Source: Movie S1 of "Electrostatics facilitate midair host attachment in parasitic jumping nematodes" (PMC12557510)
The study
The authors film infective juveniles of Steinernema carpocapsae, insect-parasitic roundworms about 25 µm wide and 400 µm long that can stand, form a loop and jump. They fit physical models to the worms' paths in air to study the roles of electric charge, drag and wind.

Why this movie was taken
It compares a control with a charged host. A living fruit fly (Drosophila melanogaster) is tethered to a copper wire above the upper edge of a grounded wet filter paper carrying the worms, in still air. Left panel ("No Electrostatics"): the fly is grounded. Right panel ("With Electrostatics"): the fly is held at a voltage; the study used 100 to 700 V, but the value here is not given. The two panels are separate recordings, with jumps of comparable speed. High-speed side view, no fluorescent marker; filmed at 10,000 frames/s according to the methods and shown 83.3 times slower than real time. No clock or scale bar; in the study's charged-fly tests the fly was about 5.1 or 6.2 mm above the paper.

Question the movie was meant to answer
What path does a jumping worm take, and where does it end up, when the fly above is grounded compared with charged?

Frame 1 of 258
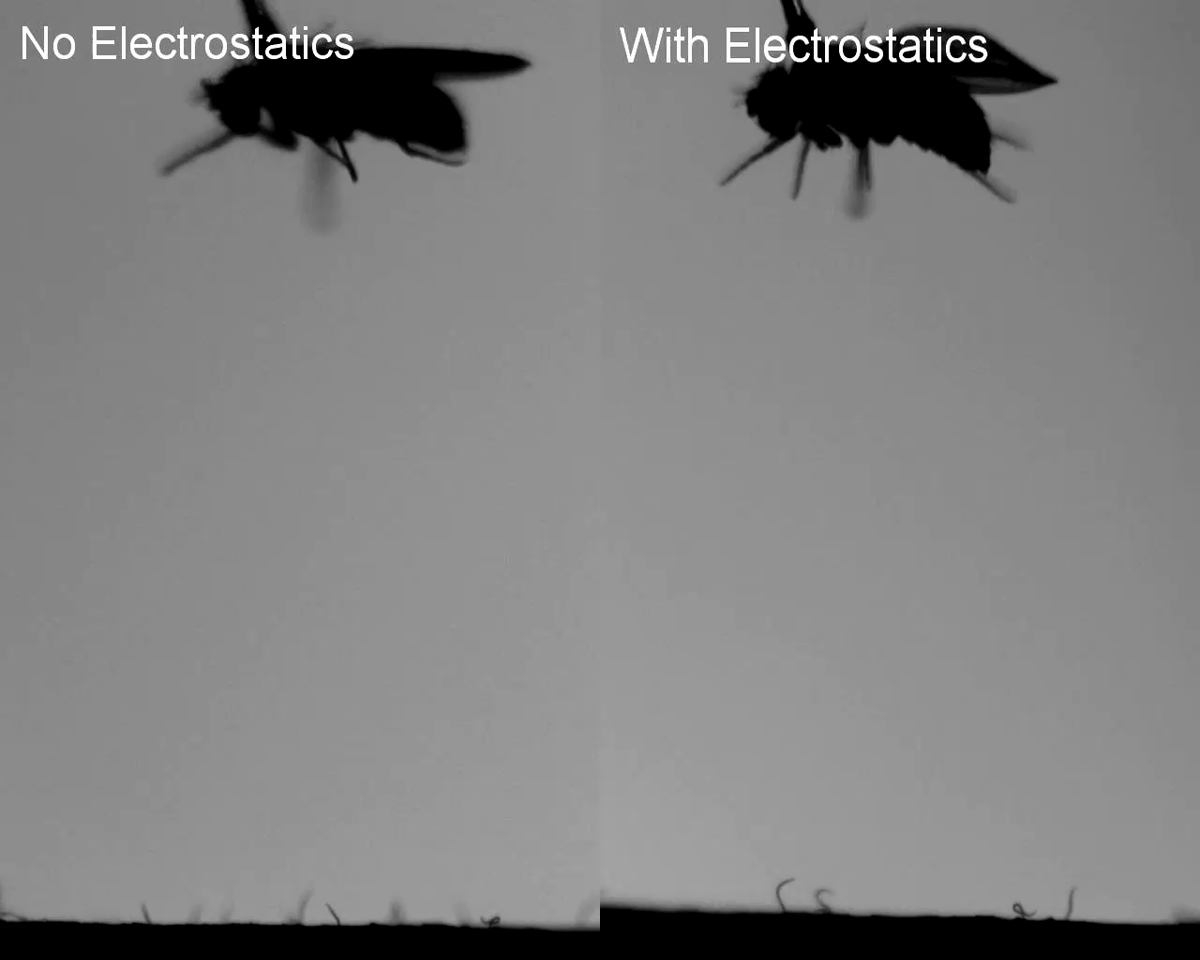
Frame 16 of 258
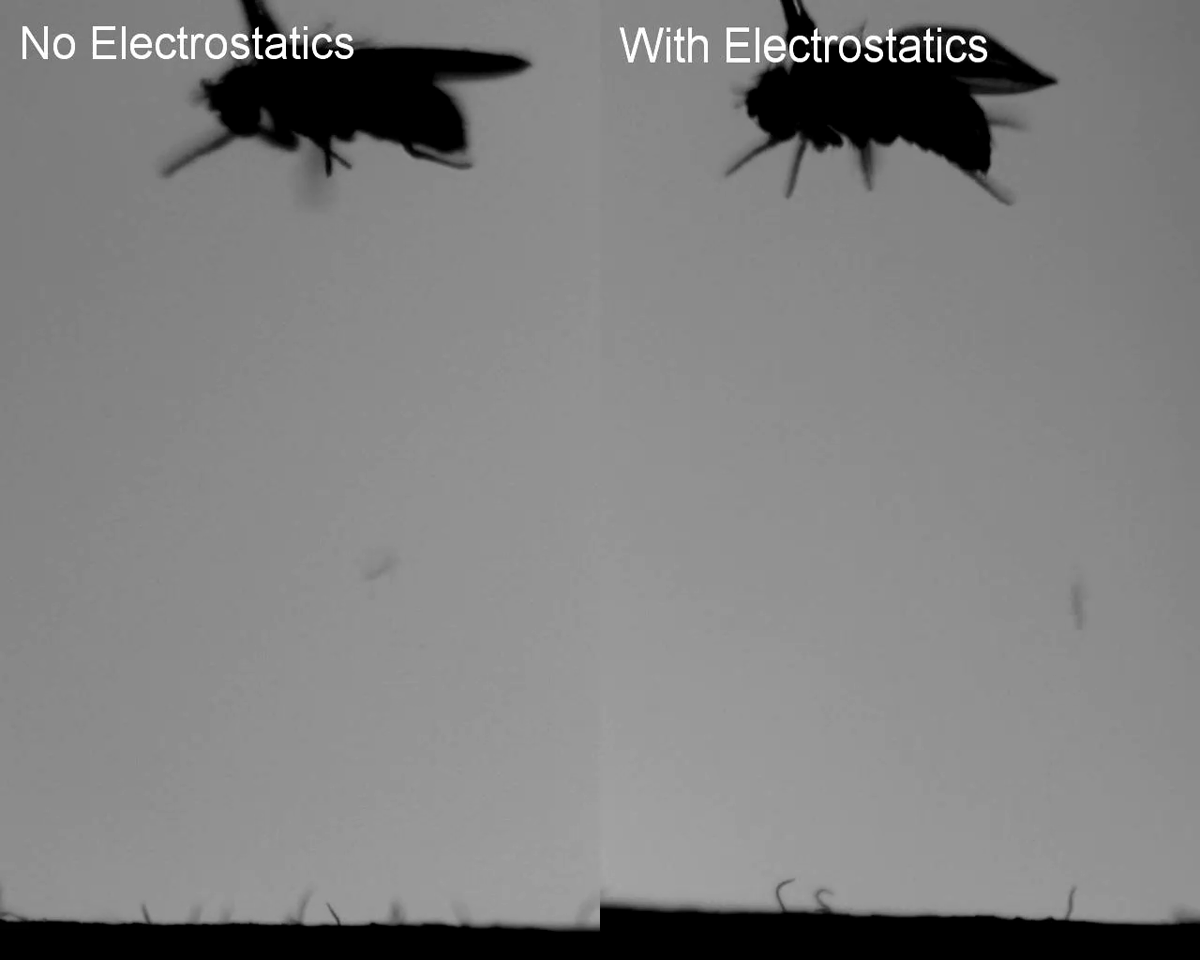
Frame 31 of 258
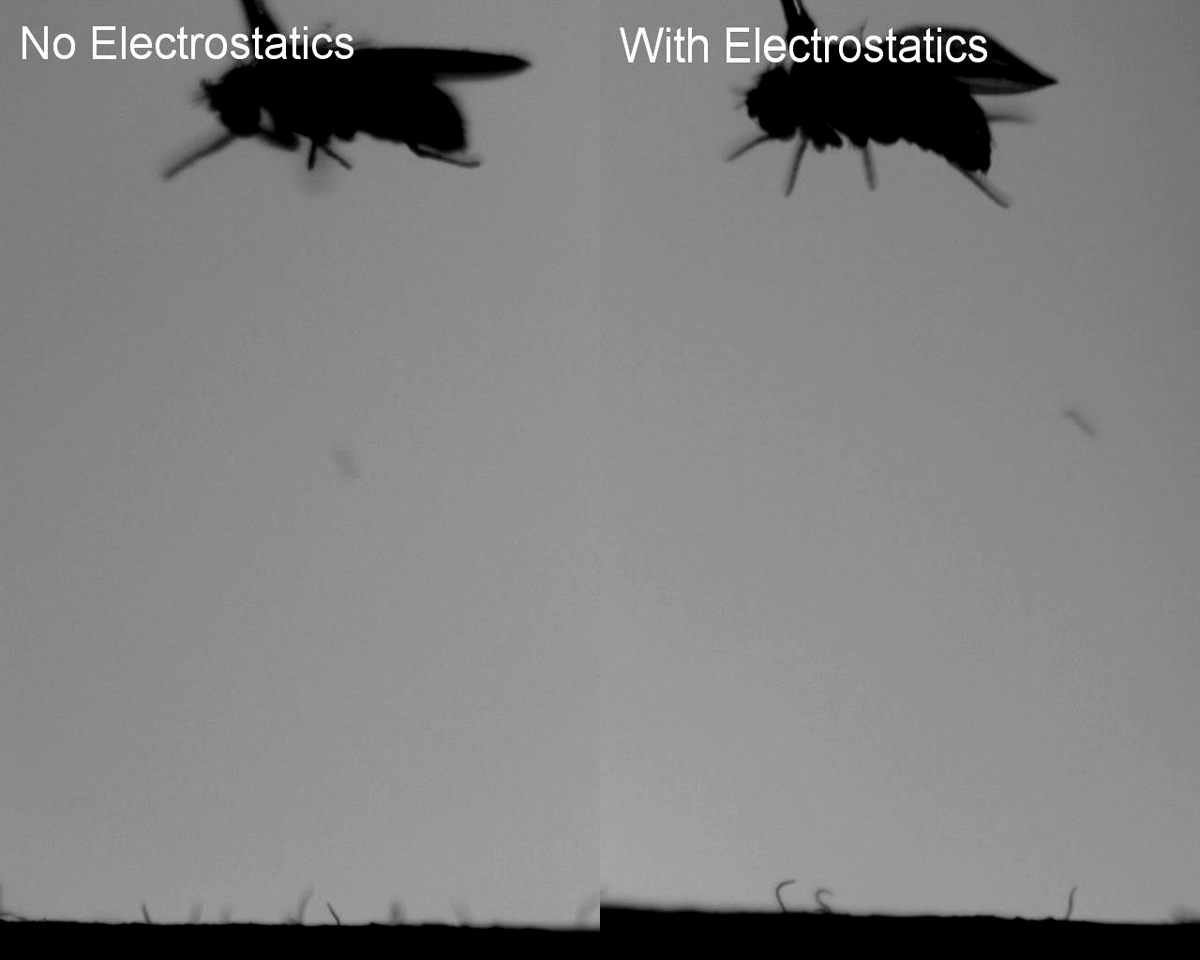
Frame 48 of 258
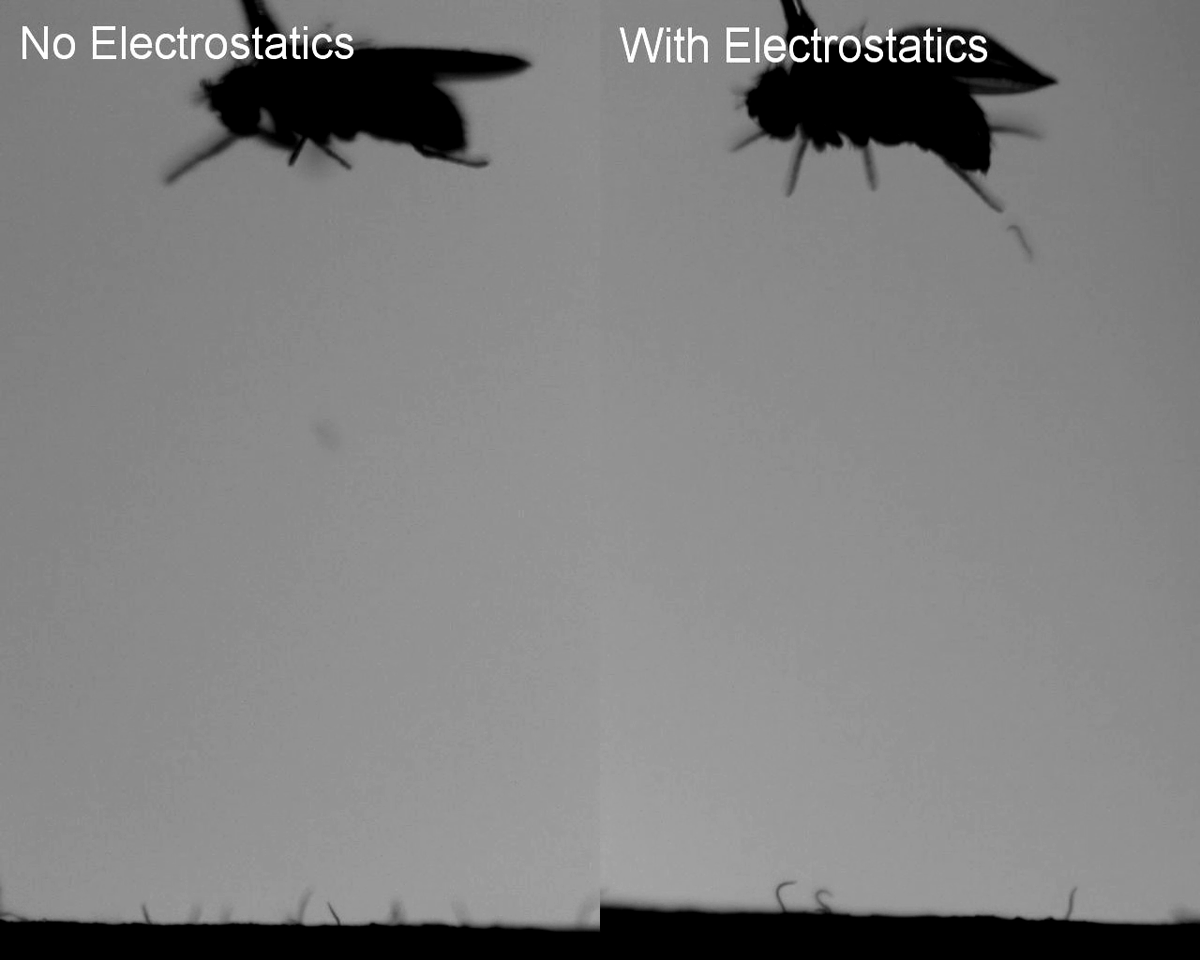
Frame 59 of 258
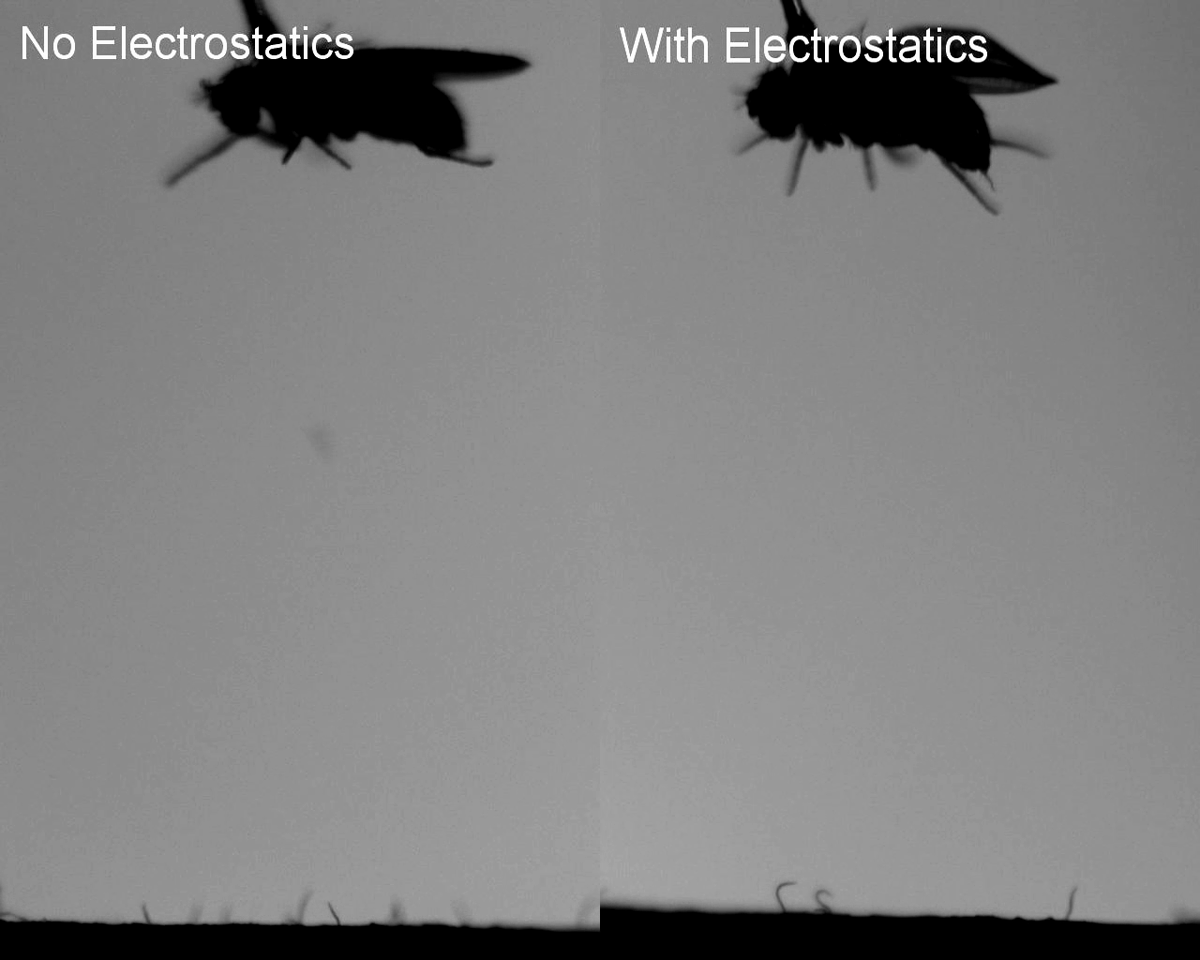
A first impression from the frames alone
Extra lift appears well before the inward turn, while the worm is still many body lengths from the host. Both worms climb at nearly the same rate between frames 8 and 15 (about 40 display units each in the contact sheets). From frame 16 to 23 the worm under the charged fly climbs roughly half as much again as the control, and from 23 to 30 about twice as much. Note 1 saw no pull by frame 16, and the summary places the separation near frame 31. This comparison puts the excess rise before the sideways turn. Inference: a mainly vertical pull may act early, with sideways steering showing only once the outward launch drift is spent. If so, the charged host would extend jump height as well as redirect the worm near contact. The main alternative is drag: the control is nearly broadside at frame 8, while the other worm is closer to end-on at frames 15-16. A small offset in launch time could also contribute.

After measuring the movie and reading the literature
Charged host lifts jumping worms from afar
In one filmed pair, the worm under a charged fly out-climbs the control from about frame 16, and although drag and body tilt could mimic part of that early gain here, two further charged movies need an upward pull before the worm turns toward the host, as the paper's own model already assumes.

A jumping worm loses speed quickly in air, so a small upward pull changes how high it gets. In the one pair filmed in Movie S1, the first reader's distances hold: equal climbs in frames 8-15, then 1.6, 2.0 and 3.4 times more climb for the worm under the charged fly. A one-frame launch offset does not remove this.

First, what went against the reading. The grounded worm, which feels no pull, gives a false pull in the same fits before frame 22, as large as the charged worm's under one drag law and about 40% of it under the other. The charged worm also has lower fitted drag: it stops tumbling, passes through a vertical posture and then leans toward the fly. The vertical excess is flat over frames 14-27, where a pull should grow. The sideways turn peaks at frame 23 and braking is visible by 16-21, so lift and steering overlap. Movie S1 alone cannot settle whether its early gain is electric. Later it can: the worm accelerates upward from about frame 36.

The missing test was whether an upward force, not just any force, is needed before the turn. I ran it on the other charged movies I opened. In 2 of 2 (S2 fly, S3 metal sphere), up to the sideways turn, a path without force misses by about 8 px, a sideways force alone by 4.1-4.6, an upward force alone by 1.2-1.9, and both by 0.7-1.3. The result survives different assumed gravity values. Starting the pull late fits worse. So in these two worms an upward pull acts before the turn, at long range. But both turn sideways slightly before the apex, so 'lift first, steering later' is not a general order. The early dominance of the vertical part follows from field lines meeting a grounded surface almost at right angles.

This is the source paper's physics. Its Eq. 1 applies the pull from launch, Fig. 3A shows attraction at detachment, and Fig. 2B and 2C plot the same 19 launches with and without charge, most far lower without. SI Figs. S3-S5 show the same behaviour. Lifting of ticks by static fields is known (PMC7616434).

Seen: the paths and which forces fit them. Untested: the charge, depth motion and each worm's own drag. What is left as new is small: how far body tilt steers the worm, from one animal.

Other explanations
1. Drag and body tilt alone. FOR: the charged worm is near vertical at frames 14-16 then holds a tilt with its upper end toward the fly; its fitted drag is lower; a no-charge fit with free anisotropy reaches rms 1.6-2.0 px over frames 4-30; the grounded worm gives false positives, including a false sideways coefficient of -11 to -27. AGAINST: that fit needs a broadside/endwise drag ratio of about 14-22, against about 2 or less for slender bodies (established knowledge), and it fails to frame 46 (rms 6.3-6.5, negative drag). Sole cause of the frame 16-23 excess 0.2; of the whole rise below 0.02.
2. Launch offset. About 1 frame; ratios remain 1.4 and 1.9. Below 0.05.
3. Vertical pull as a separate first phase, steering switched on later. FOR: in the early windows a vertical-only force fits all 3 charged worms about as well as both components. AGAINST: field geometry already gives a small early sideways share (model share in S1 at launch about 0.04); braking is visible by frames 16-21; S2 and S3 turn before the apex, and S2 and S3 up to the turn fit better with both components. 0.1.
4. Scale or depth differences between panels (worms about 45 and 54 px; control blurred). Changes sizes, cannot produce upward acceleration. Sole cause 0.05.

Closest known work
PMC12557510 (opened) is nearest: same worm and experiment, pull from launch in the model, greater height with charge plotted. What is left: the overlap of braking and lift in Movie S1, and the role of tilt (SI mentions tilt only for grounded landings). PMC7616434 (opened at passages): static fields lift ticks against gravity across millimetre gaps; same physics, resting animals. PMC8329732 (title and opening only): S. carpocapsae jump kinematics, spontaneous jumps. C. elegans and charged bumblebees: cited by the source, not found in checks, not opened.

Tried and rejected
- First left-panel track followed a fly leg; redone.
- Free acceleration plus drag on short windows was degenerate, errors up to 0.5 px/frame^2.
- Residual forces with one assumed isotropic drag were large for the grounded worm too; not used.
- A 3D fit returned no output.
- Grounded-worm fits over longer windows were unstable and one attraction fit failed (rms 126).
- S4 as falling-speed control: wind and scale differ; it sinks at only about 0.5 px/frame, so slow sinking is not by itself proof of charge in wind.
- S3 to frame 150 fits poorly (rms about 8); only pre-turn fits are used.
- Not possible here: the same worm with charge off, depth position, S1 voltage.

